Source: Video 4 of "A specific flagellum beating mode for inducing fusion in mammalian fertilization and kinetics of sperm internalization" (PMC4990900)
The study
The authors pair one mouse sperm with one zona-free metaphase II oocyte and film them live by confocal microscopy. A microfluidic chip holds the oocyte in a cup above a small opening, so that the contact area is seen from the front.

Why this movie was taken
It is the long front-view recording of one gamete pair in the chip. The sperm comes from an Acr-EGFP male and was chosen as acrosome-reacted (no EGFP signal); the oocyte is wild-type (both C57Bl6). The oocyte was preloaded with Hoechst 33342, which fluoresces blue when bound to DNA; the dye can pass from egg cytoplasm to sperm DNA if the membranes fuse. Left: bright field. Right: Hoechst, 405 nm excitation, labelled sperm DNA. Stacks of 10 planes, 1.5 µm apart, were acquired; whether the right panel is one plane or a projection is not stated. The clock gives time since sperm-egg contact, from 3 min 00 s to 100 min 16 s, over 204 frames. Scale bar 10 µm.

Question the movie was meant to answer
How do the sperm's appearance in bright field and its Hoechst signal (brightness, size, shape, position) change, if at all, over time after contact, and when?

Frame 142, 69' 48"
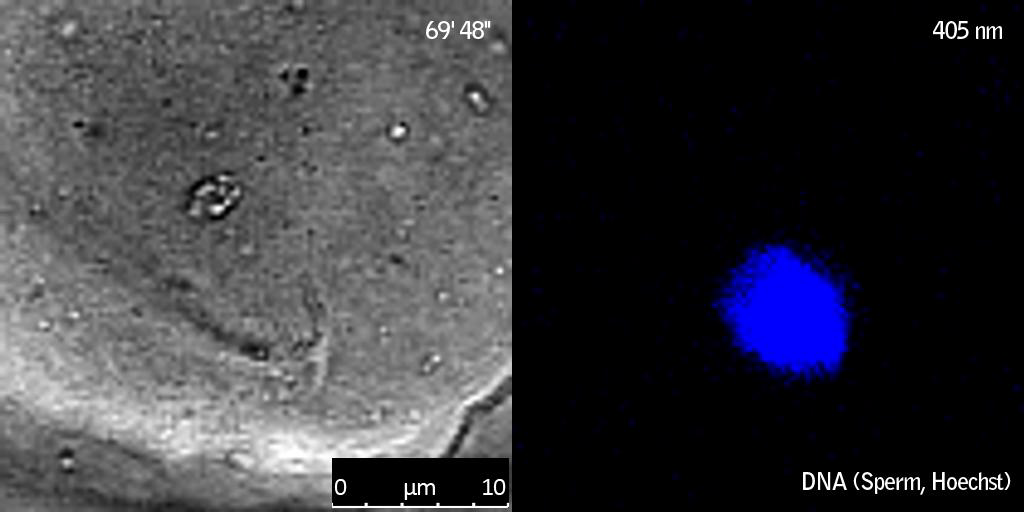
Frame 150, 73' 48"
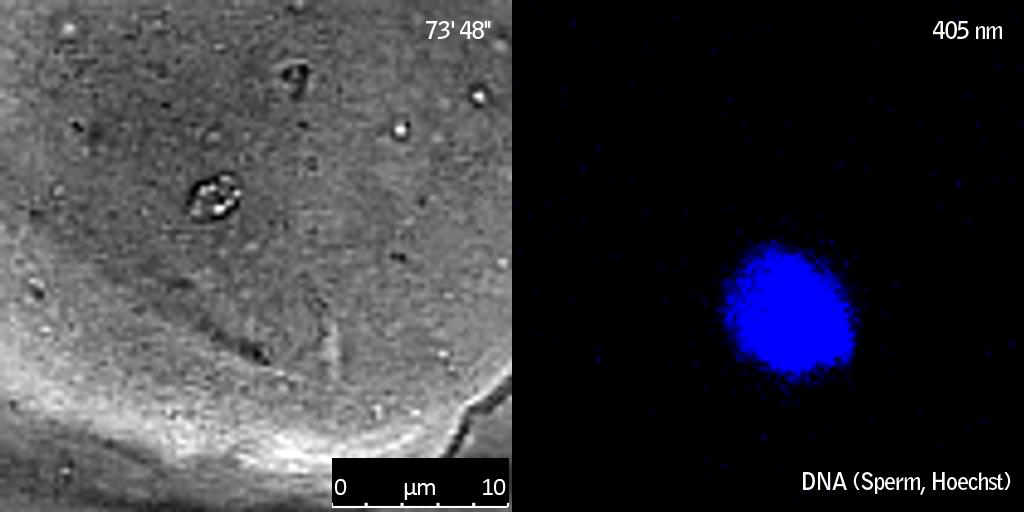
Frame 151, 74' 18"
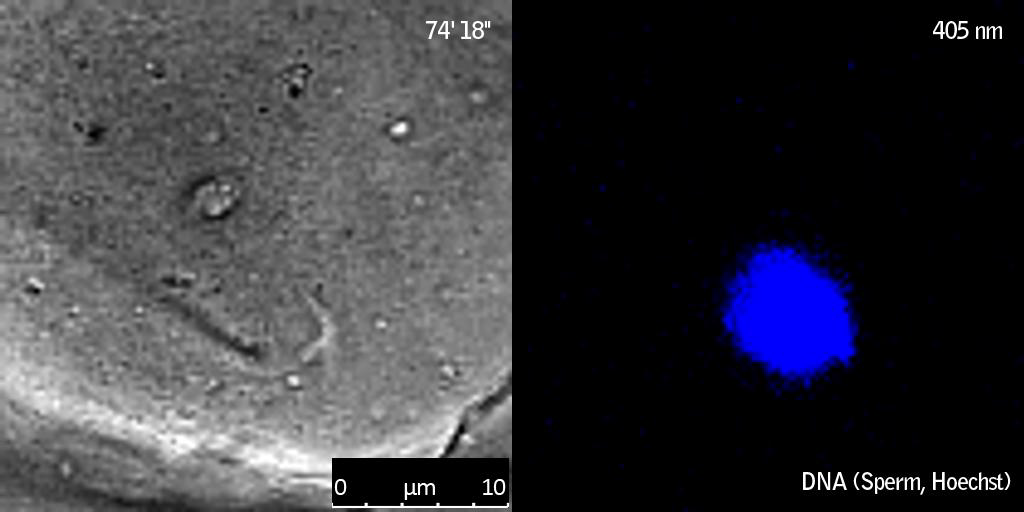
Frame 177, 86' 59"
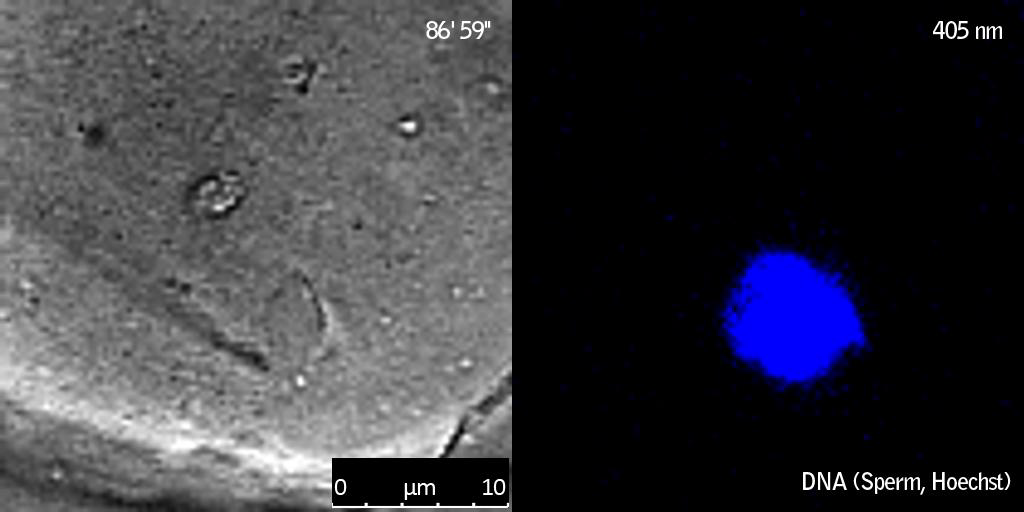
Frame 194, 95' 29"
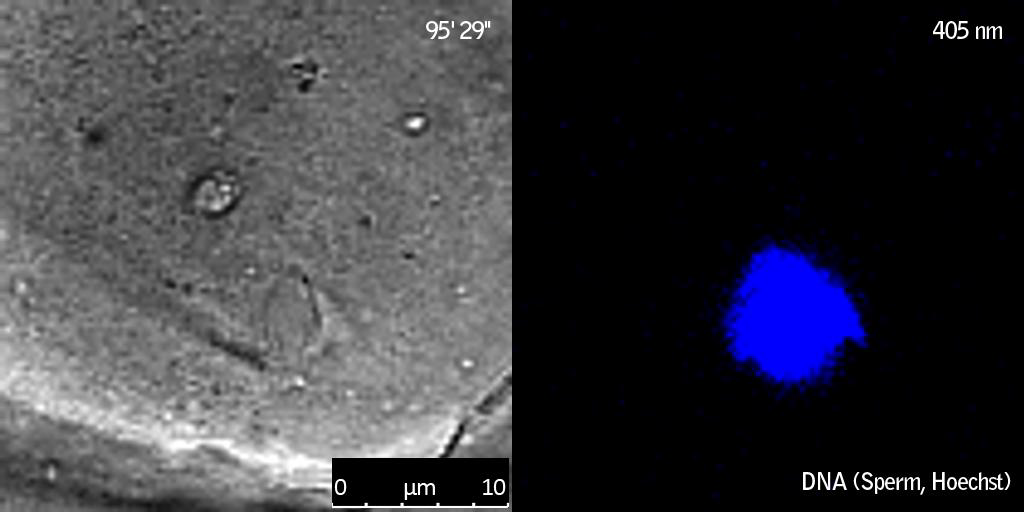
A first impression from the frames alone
The late point on the swollen chromatin may be the former hook tip, carried round the margin, and not a new protrusion. Seen in the frames: the hook nub at about 60-63 min continues as a corner at 69'48", 73'48" and 77 min, then becomes the sharp point with a notch at 83-95 min. By eye, this corner moves roughly 2 µm along the margin while the centre of the DNA hardly moves, a turn of about 20-25 degrees about that centre. This revises the notes, which treat the hook as absorbed by 69'48" and the point as sharpening from about 78 min. Inference: a small piece of hook chromatin may resist unpacking for more than an hour after dye entry and serve as a natural landmark for the front of the nucleus, so that the notch marks the old hook base. Slow rotation of the nucleus, or uneven swelling behind the hook, could move it. The focus change at 74'18" falls within the interval, but the corner is visible before and after it.

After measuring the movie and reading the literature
Sperm hook corner shifts along swelling DNA
In the one sperm-egg pair filmed, the point left by the sperm's hooked end can be followed in every frame while the sperm DNA swells, and its outline position shifts about 3 µm along the edge of the DNA while the rest of the outline does not turn in the image plane.

When a mouse sperm enters the egg, its hooked, tightly packed nucleus swells to a rounded mass. The first reader proposed that a sharp point seen late on this mass is the old hook end, carried round the margin. Everything below rests on one cell in one movie, seen as a flat outline. No other movie opened shows decondensation.

The identity holds. I unwrapped the Hoechst outline in every frame. One bump runs without a break from the hook to the late point at three thresholds. In frames 110-204 it is the largest bump on the outline in 95 of 95 frames. In all 15 frames of the crossing, 151-165, it stands at intermediate angles, so one corner did not fade while another arose. Against this, it becomes about three times lower and at its weakest is only 1.6 times the next bump. It also drifts slightly the other way first. The shift is about 40 degrees, 2.7 µm, between frames 136 and 188, larger than estimated by eye. Background drift is under 0.3 µm.

Rotation of the nucleus in the image plane is excluded: the rest of the outline turns 0 to 4 degrees, and the same test recovers an imposed 40-degree turn. Meanwhile the lower side bulges 12-16 px, and the margin where the notch forms falls back about 5 px.

What moves the corner is not established. The bright-field crescent, the last visible piece of the sperm front, shifts in the same sense. But the correlation of 0.91 falls to 0.19 when the trend is removed, frame-to-frame changes are unrelated, and before frame 136 the two disagree. A tie to the remnant is therefore possible (0.4), not shown. Uneven swelling or tilt in depth could do the same. Resistance of hook chromatin to unpacking is untested because the signal is clipped. The notch is not shown to be the hook base: the dips beside the hook vanish around frames 135-140, and one returns only after about 165.

The source paper, the nearest known work, reports that the top of the acrosome cap persists after decondensation, arrows it in this cell and draws a hook-shaped remnant. Stills of a second pair keep a thin DNA stalk at 79 min. What is left as new is the tracked continuity and shift of the DNA corner in this cell: a modest extension. The original z-stacks would decide between a shift along the margin and tilt.

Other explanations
1) New protrusion after the hook is absorbed: about 0.1. For: prominence falls threefold, to 1.6 times the next bump. Against: on the track in 95 of 95 frames, intermediate angles in 15 of 15. 2) In-plane rotation of the whole nucleus: about 0.03; rest of outline 0 to +4 deg, positive control recovered. 3) Roll or tilt in depth seen in projection: about 0.35, not exclusive. For: the paper reports tilt during internalisation and signal in many layers. Against: the apex stays at -111 to -119 deg, which argues only against a roll of the whole mass. Untested without z-stacks. 4) Uneven swelling that displaces the corner passively, no tie to the remnant: about 0.35. For: ventral lobe grows 12-16 px; corner and crescent are not coupled beyond their trend. Against: the point itself extends 1.3 µm at its new angle. 5) Focus, drift or splice: below 0.03; shift under 0.3 µm, and the move begins before the focus step. A display cut-off effect is limited by agreement of three thresholds. 6) Notch = old hook base: not shown, and the track speaks against continuity. The dips beside the hook fade by about frames 135-140 and a ventral dip returns only after about 165.

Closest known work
Nearest: PMC4990900 (source, opened): same cell; intact anterior remnant after decondensation, and a hook-shaped remnant drawn. New here: only the frame-by-frame continuity of the DNA corner with the hook and its 40 deg shift past a non-turning outline. PMC2626249 (opened, passages): sea urchin nuclear-envelope remnants at the tip and base of the sperm nucleus persist while chromatin decondenses; similar persistent polar landmark, but membrane, another species, no movement. PMC8347300 (opened, passages): murid perforatorium is a hook-shaped theca extension around and beyond the apical nucleus; candidate structure, no fate of hook DNA. PMC9663942 (opened, passages): in pig IVF the theca protein CRISP2 disperses before nuclear decondensation; speaks against a long-lived theca, though it is another species and mainly a post-acrosomal protein. PMC8120241 (opened, passages): species differences in decondensation, nothing found on the hook. Nine searches, open papers by title and abstract only, listed no live tracking of the mouse hook through decondensation.

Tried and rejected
Highest contour curvature per frame: noisy, often off the track; replaced by the radial bump. Brightest bright-field spot near the DNA margin: caught a granule near 73-80 deg, r = -0.48 with the corner; repeated with that sector excluded and a fixed centre. The resulting r = 0.92 was then detrended and largely lost (0.19-0.31; frame differences near 0), so coupling is lowered to a shared trend. Prominence compared only with sectors lacking the apex was too kind and is replaced by all angles. Compaction from brightness: rejected because of clipping. First script failed on a missing module.

